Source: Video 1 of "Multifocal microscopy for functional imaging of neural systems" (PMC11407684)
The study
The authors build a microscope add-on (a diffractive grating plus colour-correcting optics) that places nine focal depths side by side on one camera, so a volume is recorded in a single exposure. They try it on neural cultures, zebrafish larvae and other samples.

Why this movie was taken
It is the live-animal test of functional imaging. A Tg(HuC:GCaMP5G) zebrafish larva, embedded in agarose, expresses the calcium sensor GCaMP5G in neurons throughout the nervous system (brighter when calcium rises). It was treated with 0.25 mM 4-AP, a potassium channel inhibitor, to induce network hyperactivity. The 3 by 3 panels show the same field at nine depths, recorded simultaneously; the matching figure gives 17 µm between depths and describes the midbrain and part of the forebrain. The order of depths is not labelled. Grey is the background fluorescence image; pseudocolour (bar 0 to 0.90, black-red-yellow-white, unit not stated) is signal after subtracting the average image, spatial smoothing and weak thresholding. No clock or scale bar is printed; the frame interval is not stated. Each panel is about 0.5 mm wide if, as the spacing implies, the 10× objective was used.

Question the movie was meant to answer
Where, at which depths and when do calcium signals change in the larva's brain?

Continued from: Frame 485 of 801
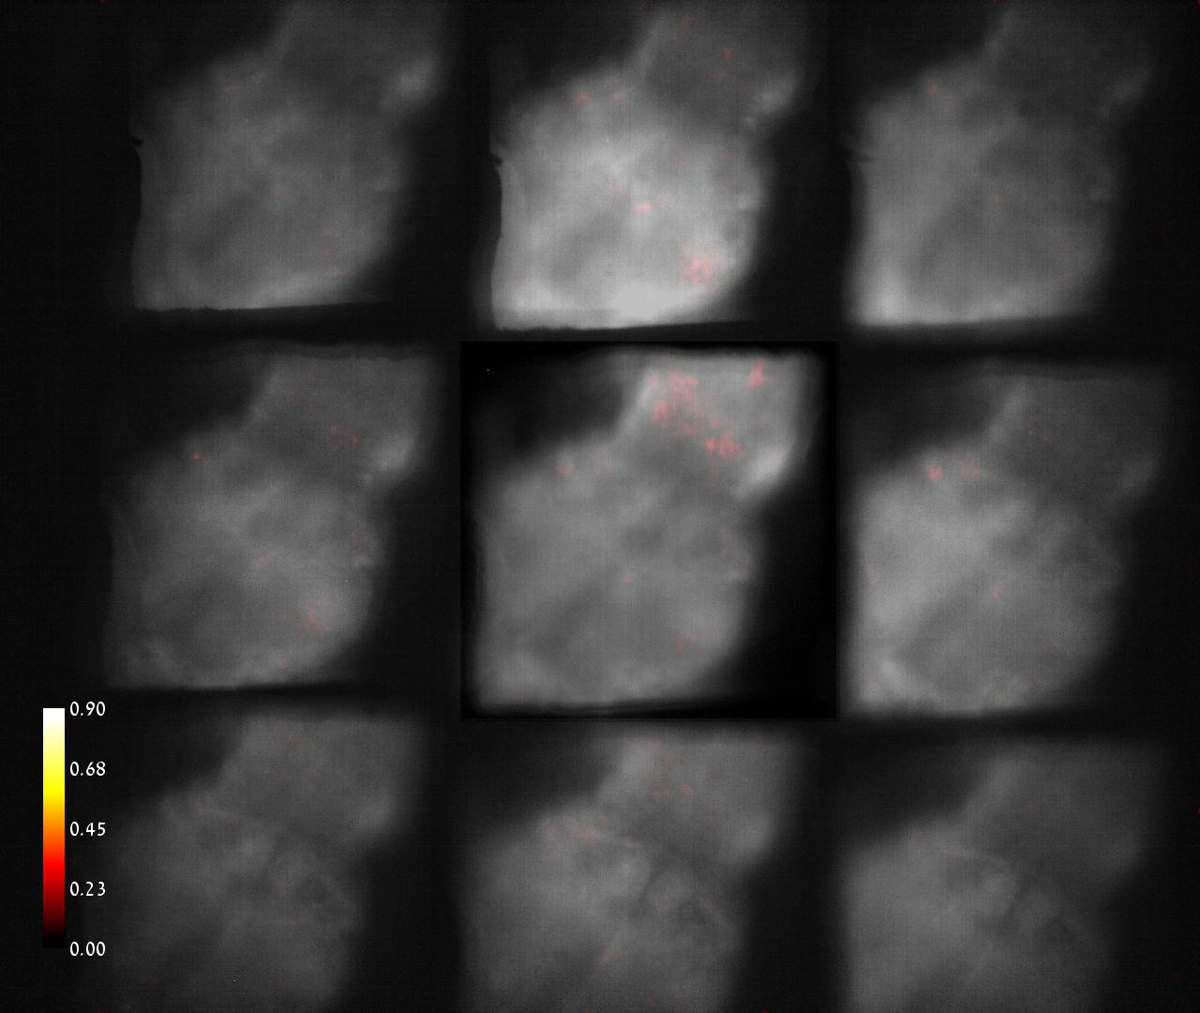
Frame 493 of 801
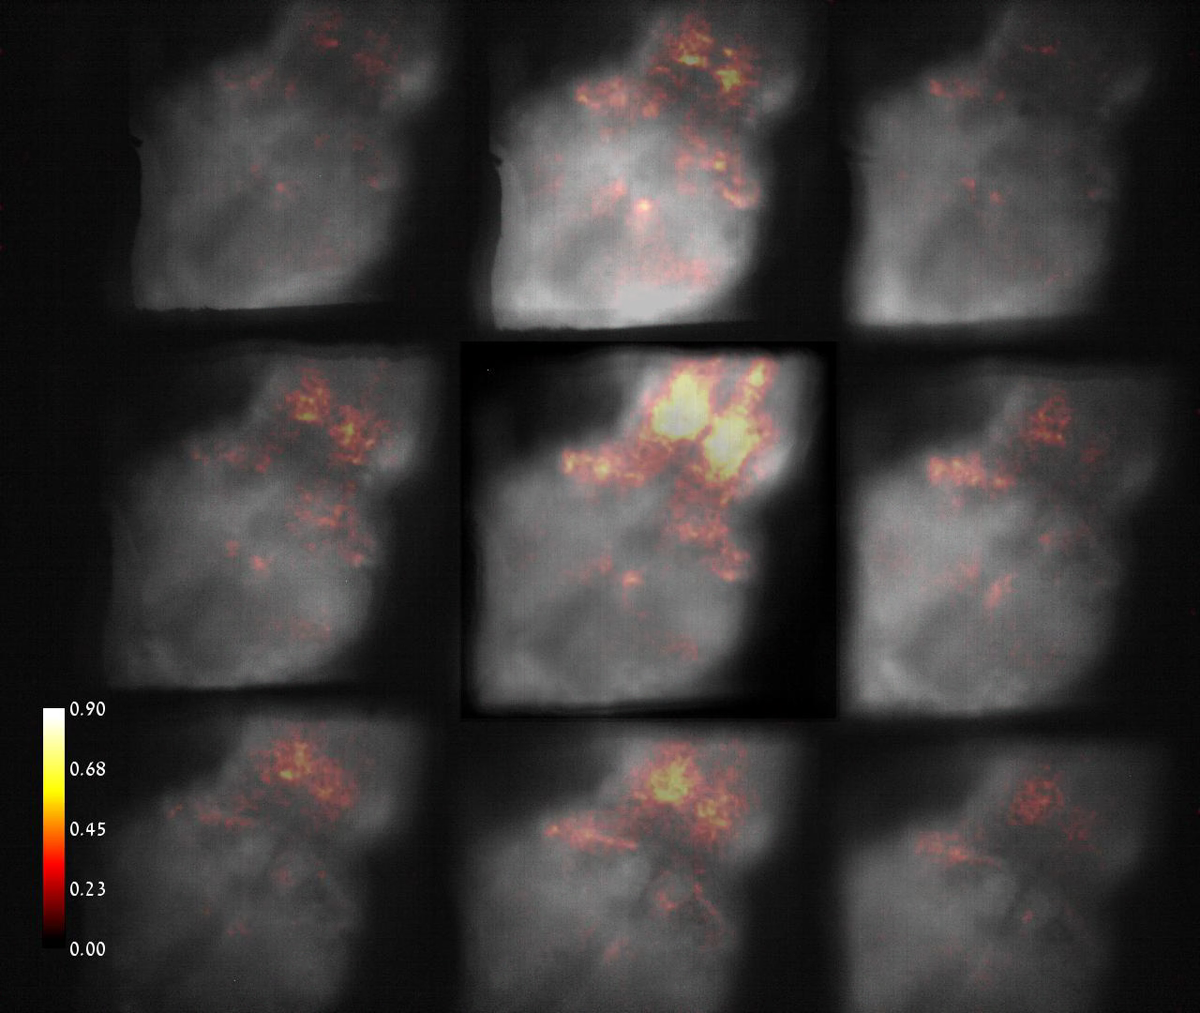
The foci that relit at frame 485 prove to be the start of a fifth large burst, the strongest forebrain response among the frames described so far. By frame 488 calcium has soared in both forebrain territories, as expected when primed neurons cross threshold together through recurrent excitation. They dip slightly at frame 491, then grow again and, at the depth where they are strongest, saturate the scale by frame 493, while their core stays comparatively dim. The dip may mark a brief push by inhibition or fewer spikes before recruitment resumes.

Neurons on both sides of the constriction and a compact inner midbrain group join by frame 488. On one side, activity then extends by frame 493 to a marginal patch next to the constriction, suggesting local recruitment after the fast, shared ignition. The long-active lateral midbrain site, faint at frame 485, only brightens modestly to frame 489 and then turns diffuse, further weakening the case for strong lateral firing as the trigger.

The thin line running inward from the opposite constriction group returns during this burst at several depths. Its recurrence makes active axons or neuropil more plausible, although edge movement remains possible.

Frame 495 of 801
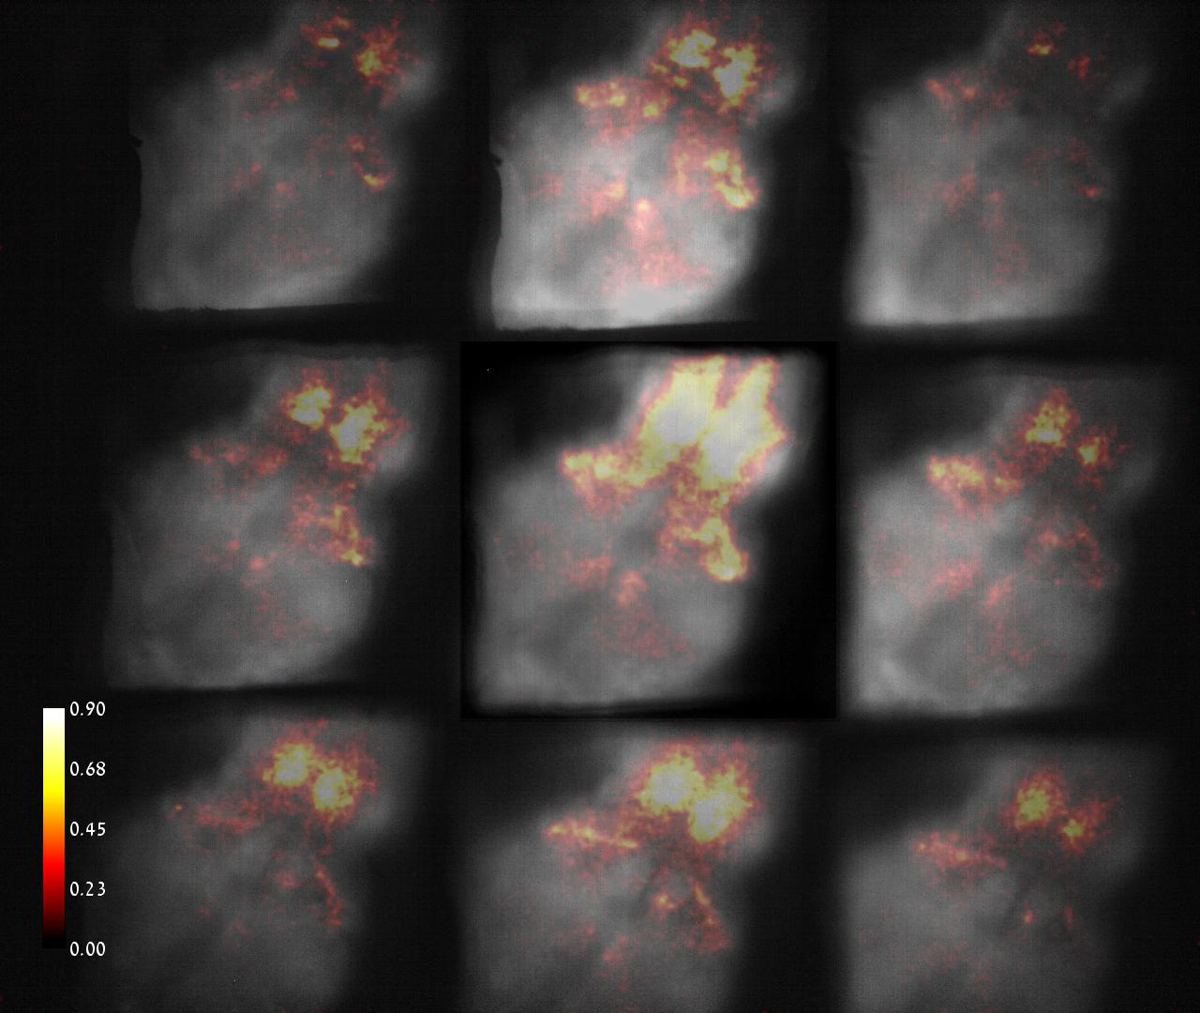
The fifth burst surges a second time: within two frames the forebrain goes from strong activity to its strongest and most nearly merged recruitment yet, so the growth up to frame 493 was not its peak. Calcium in both territories now exceeds the scale at several depths, and at the strongest depth they nearly merge, leaving only a narrow dim seam, though scattered light may help fill the core. The surge probably reflects recurrent excitation outrunning inhibition, with 4-AP boosting transmitter release.

Neurons on both sides of the constriction brighten sharply as well, and the marginal midbrain patch beside it jumps to a strong signal. This patch lies nearer the forebrain than the long-active lateral site, which is almost silent, so a very strong burst can proceed without that site. The patch follows forebrain ignition and looks like a recruited partner. The compact inner midbrain group gains weak, diffuse activity around it, so recruitment remains selective.

The thin line sharpens, and a second slender streak strengthens on the other side at two depths. Paired tracts are possible, but edge movement is not excluded.

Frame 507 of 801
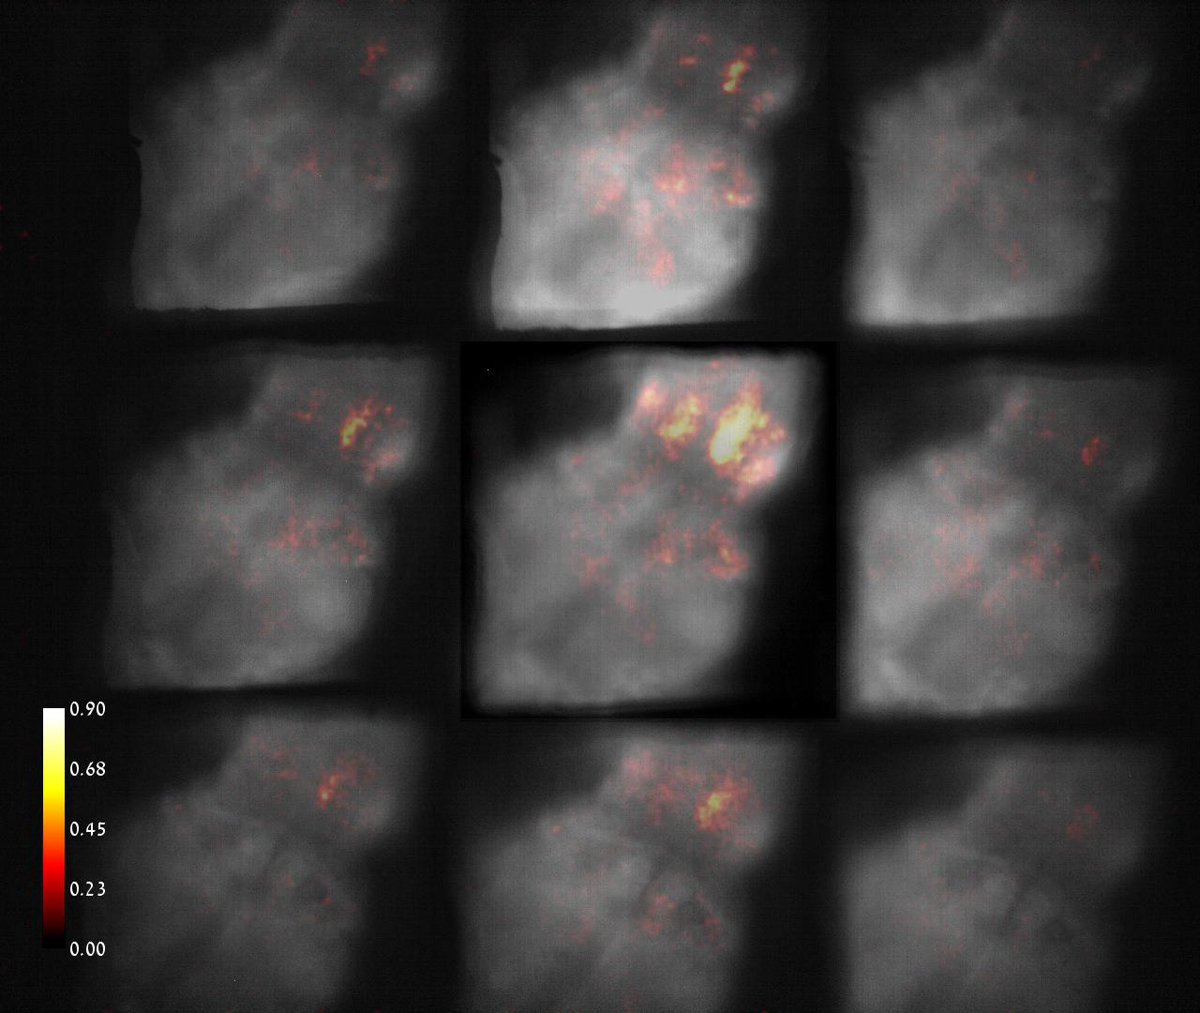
The fifth burst ends in stages, with the forebrain outlasting most of the midbrain. From frame 497 both forebrain territories shrink toward their centres, as expected when firing stops and calcium is pumped out, leaving the most heavily loaded populations visible longest. The decline is lopsided: by frame 507 the territory on the side of the bright marginal patch is still saturated at the strongest depth, while its partner has broken into small patches. Longer firing, a larger calcium load or a slightly different depth could explain this.

The constriction group on the opposite side fades first, largely by frame 503; the marginal patch beside the constriction stays strong until then and has lost most of its signal by frame 507. Meanwhile weak activity broadens among inner midbrain neurons to about frame 501, suggesting late, limited recruitment before inhibition or depletion prevails. Some patches there persist. The long-active lateral site stays silent throughout.

The thin line and second streak fade gradually alongside neighbouring active groups, which favours neural activity over tissue movement without excluding it.

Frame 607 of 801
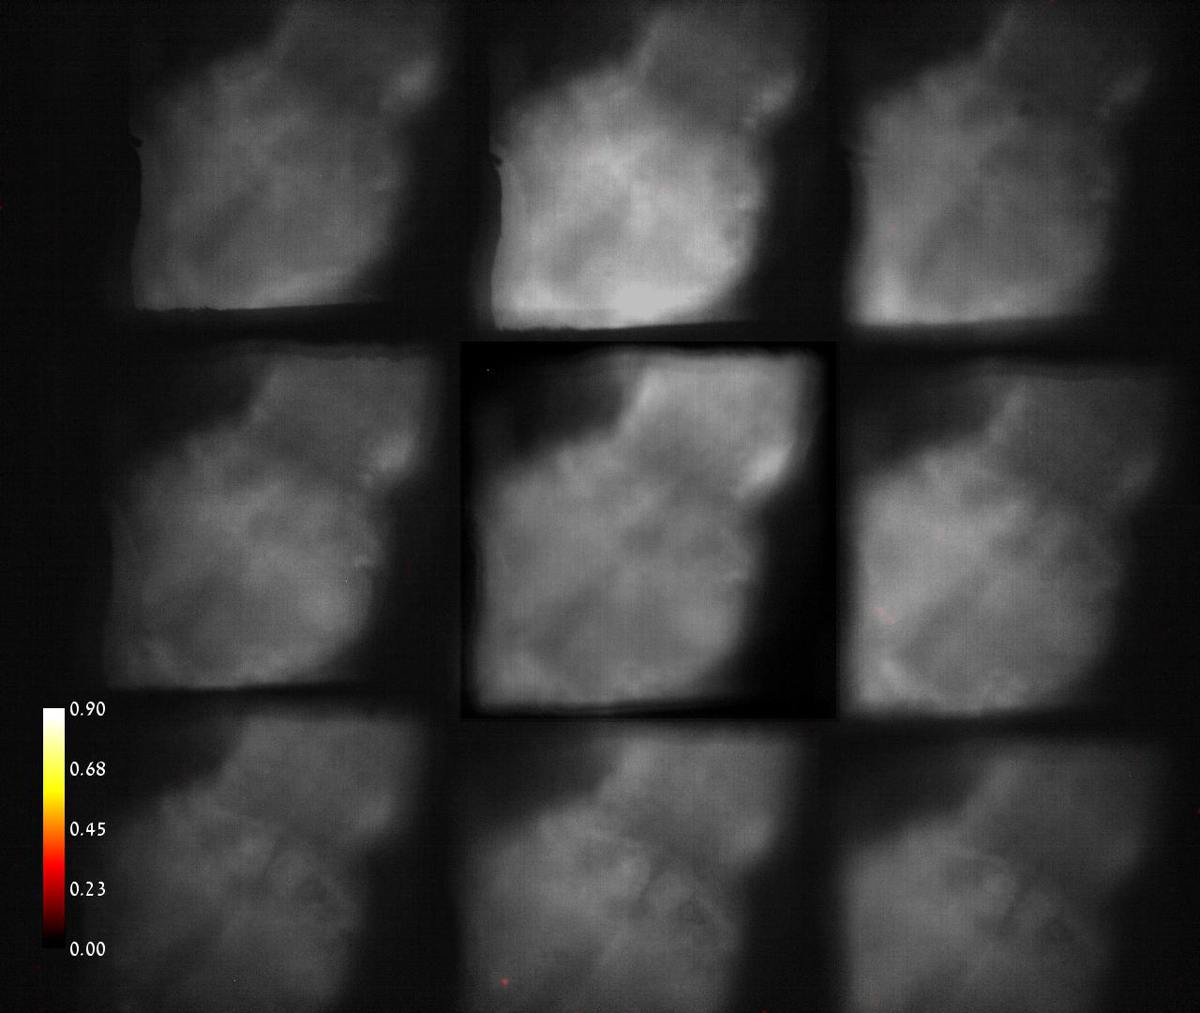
The brain falls nearly silent after the fifth burst, then produces two weak, distributed events, the second leading into a strong midbrain one. By frame 524 little but a speck on the margin beside the constriction stays above average. From frame 531 small sites on both midbrain sides light first; the forebrain joins at frame 539 and the long-active lateral site at about frame 545, and all fade by frame 551. Coupling has returned but recruitment stalls, probably because inhibition or transmitter depletion persists.

At frames 557 to 561 the forebrain and the nearby constriction group fire weakly again. As they fade, the midbrain strip opposite the lateral site lights by frame 563, and an intense focus ignites at its far end by frame 565; a second focus nearer the forebrain strengthens by about frame 573, with a tail beyond it. They appear at all nine depths, partly perhaps through scattered light. Forebrain input may have helped start this event, but the forebrain falls quiet while the foci fire, so strong midbrain firing need not re-engage it.

By frame 590 those foci are weak and inner midbrain neurons are active instead, consistent with spread or delayed recruitment. The far focus flickers again near frame 600. At frame 607 calcium is near average everywhere, except for specks at its site at two depths, perhaps the last calcium being cleared.

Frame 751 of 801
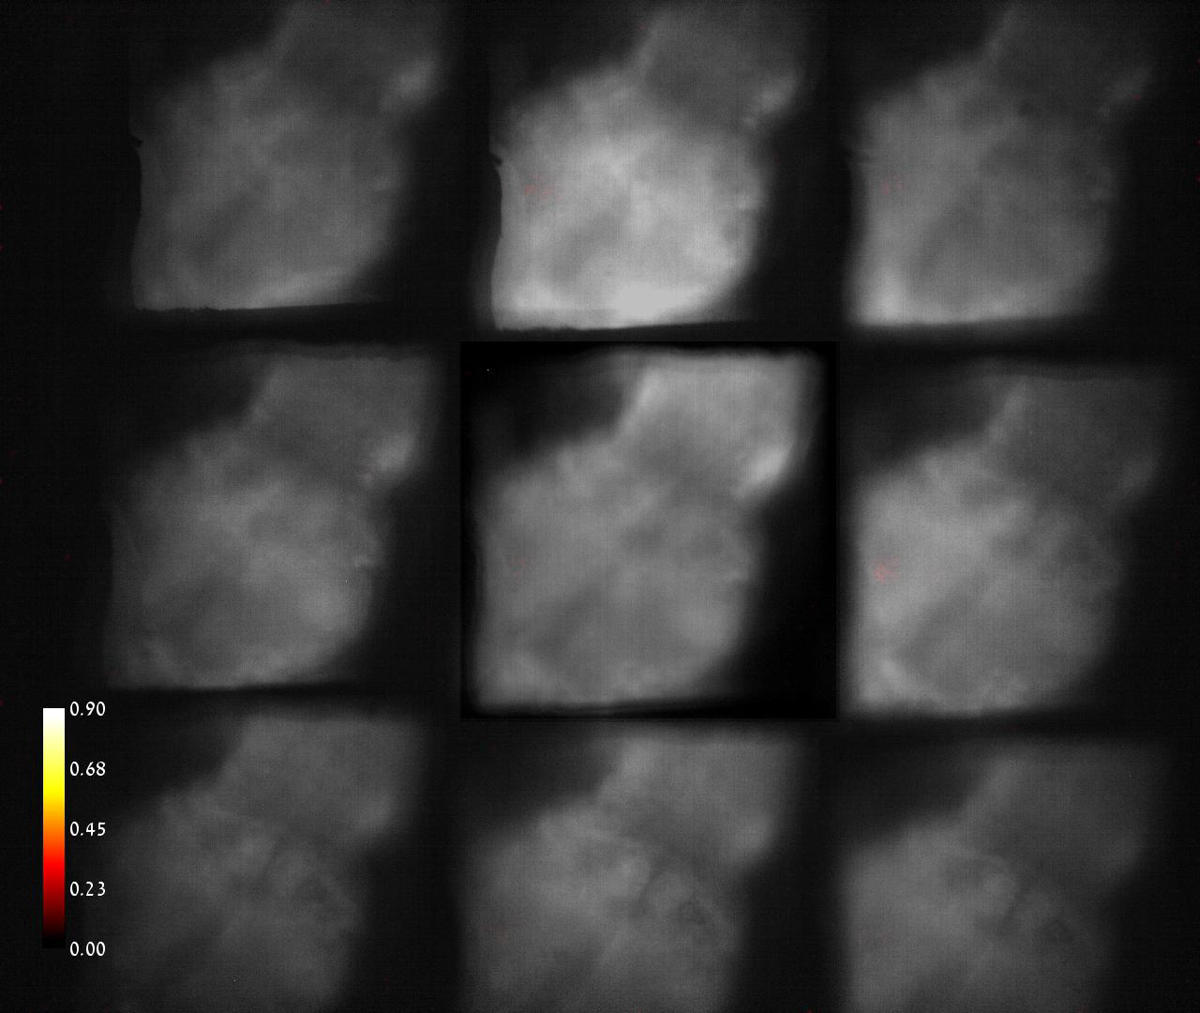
The brain stays in its longest lull yet, broken only by a few weak local flickers. At frames 645 to 651 the forebrain's tip group brightens faintly, visible at one depth. From frame 655 a faint calcium rise appears in the midbrain on the side opposite the lateral site, within the strip that fired strongly at frame 574; by frame 657 it includes a spot at that event's far focus, and the spot outlasts the strip until about frame 675. The far end of the strip flickers again at frames 729 to 737, and a smaller rise appears nearer the forebrain at frame 751. Matching positions at several depths, at least for the clearer flickers, make neural activity likelier than noise, so this hub probably remains near threshold but cannot recruit its neighbours.

The two forebrain territories do not visibly engage in this interval, so any recovery-paced rhythm has failed. Persistent inhibition, transmitter depletion or depolarization-induced channel inactivation could hold the network down, even though 4-AP is presumably still present. Bleaching against a fixed average could also hide weak late activity.

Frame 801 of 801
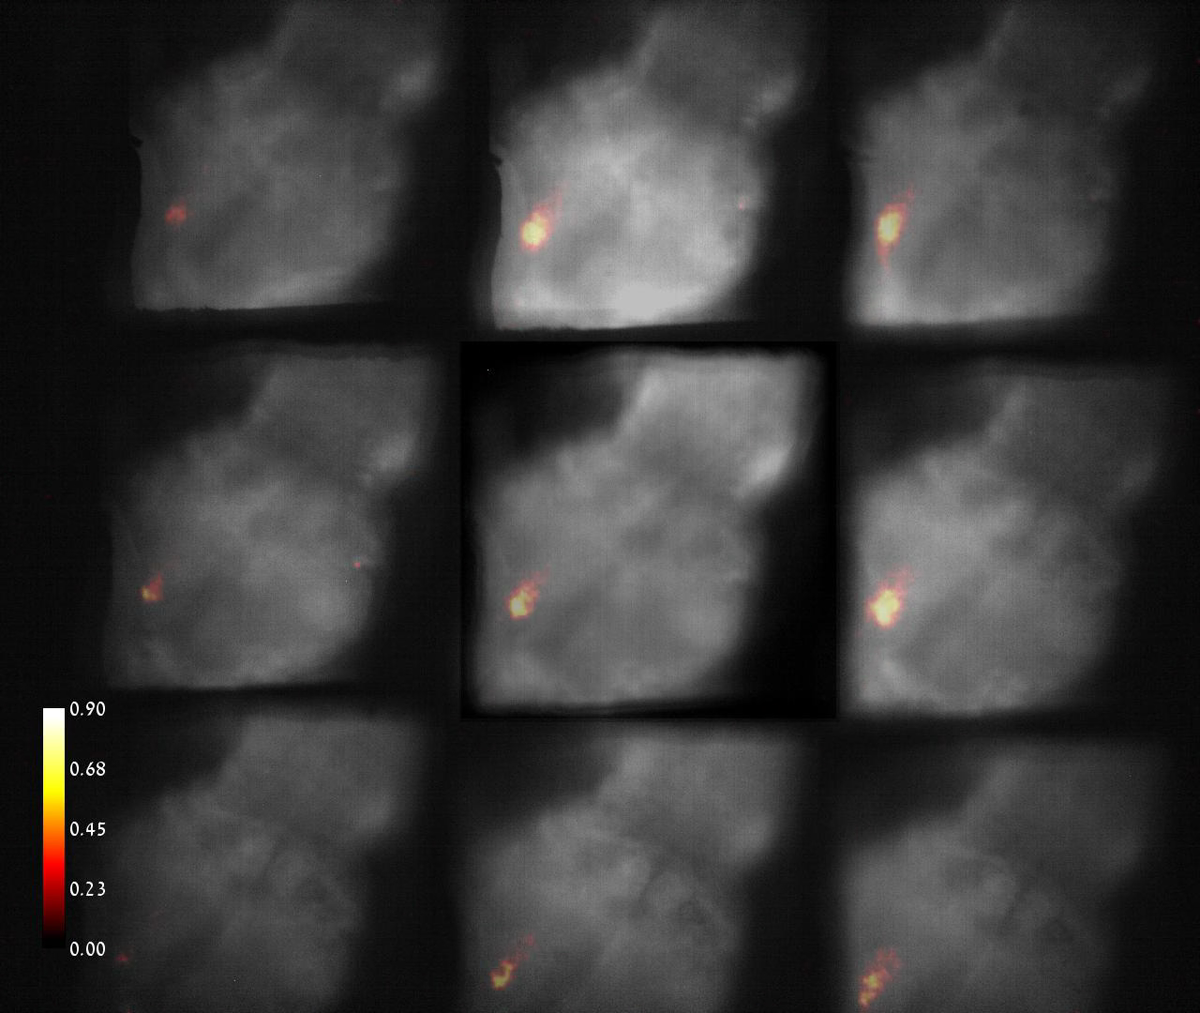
The midbrain breaks the long lull with a strong but local event on the side opposite the long-active lateral site. Calcium there is near average through frame 795, appears at frame 797 and by frame 799 to 801 a compact focus, roughly 60 µm across if the panel width is right, fires intensely with a weaker tail toward the forebrain. That size suggests many neurons and their neuropil. The focus lies where the compact group fired near frame 205, close to the far focus of the event at frame 574, so the same excitable hub has probably recovered. The flicker at frames 729 to 737 lay at this very spot, and the one near frame 660 spanned its tail and an adjacent spot, so they may have been failed attempts within the same circuit. A faint rise near the field's corner by frame 793 could be a precursor, but no active path links it to the focus.

The focus is strong at several depths and weak at others, although scattered light blurs its true extent. Its strength shows that neither bleaching nor channel inactivation had silenced this population for good. The forebrain stays quiet, so local ignition here occurs without visible network-wide recruitment; the recording ends before any later spread could be seen.

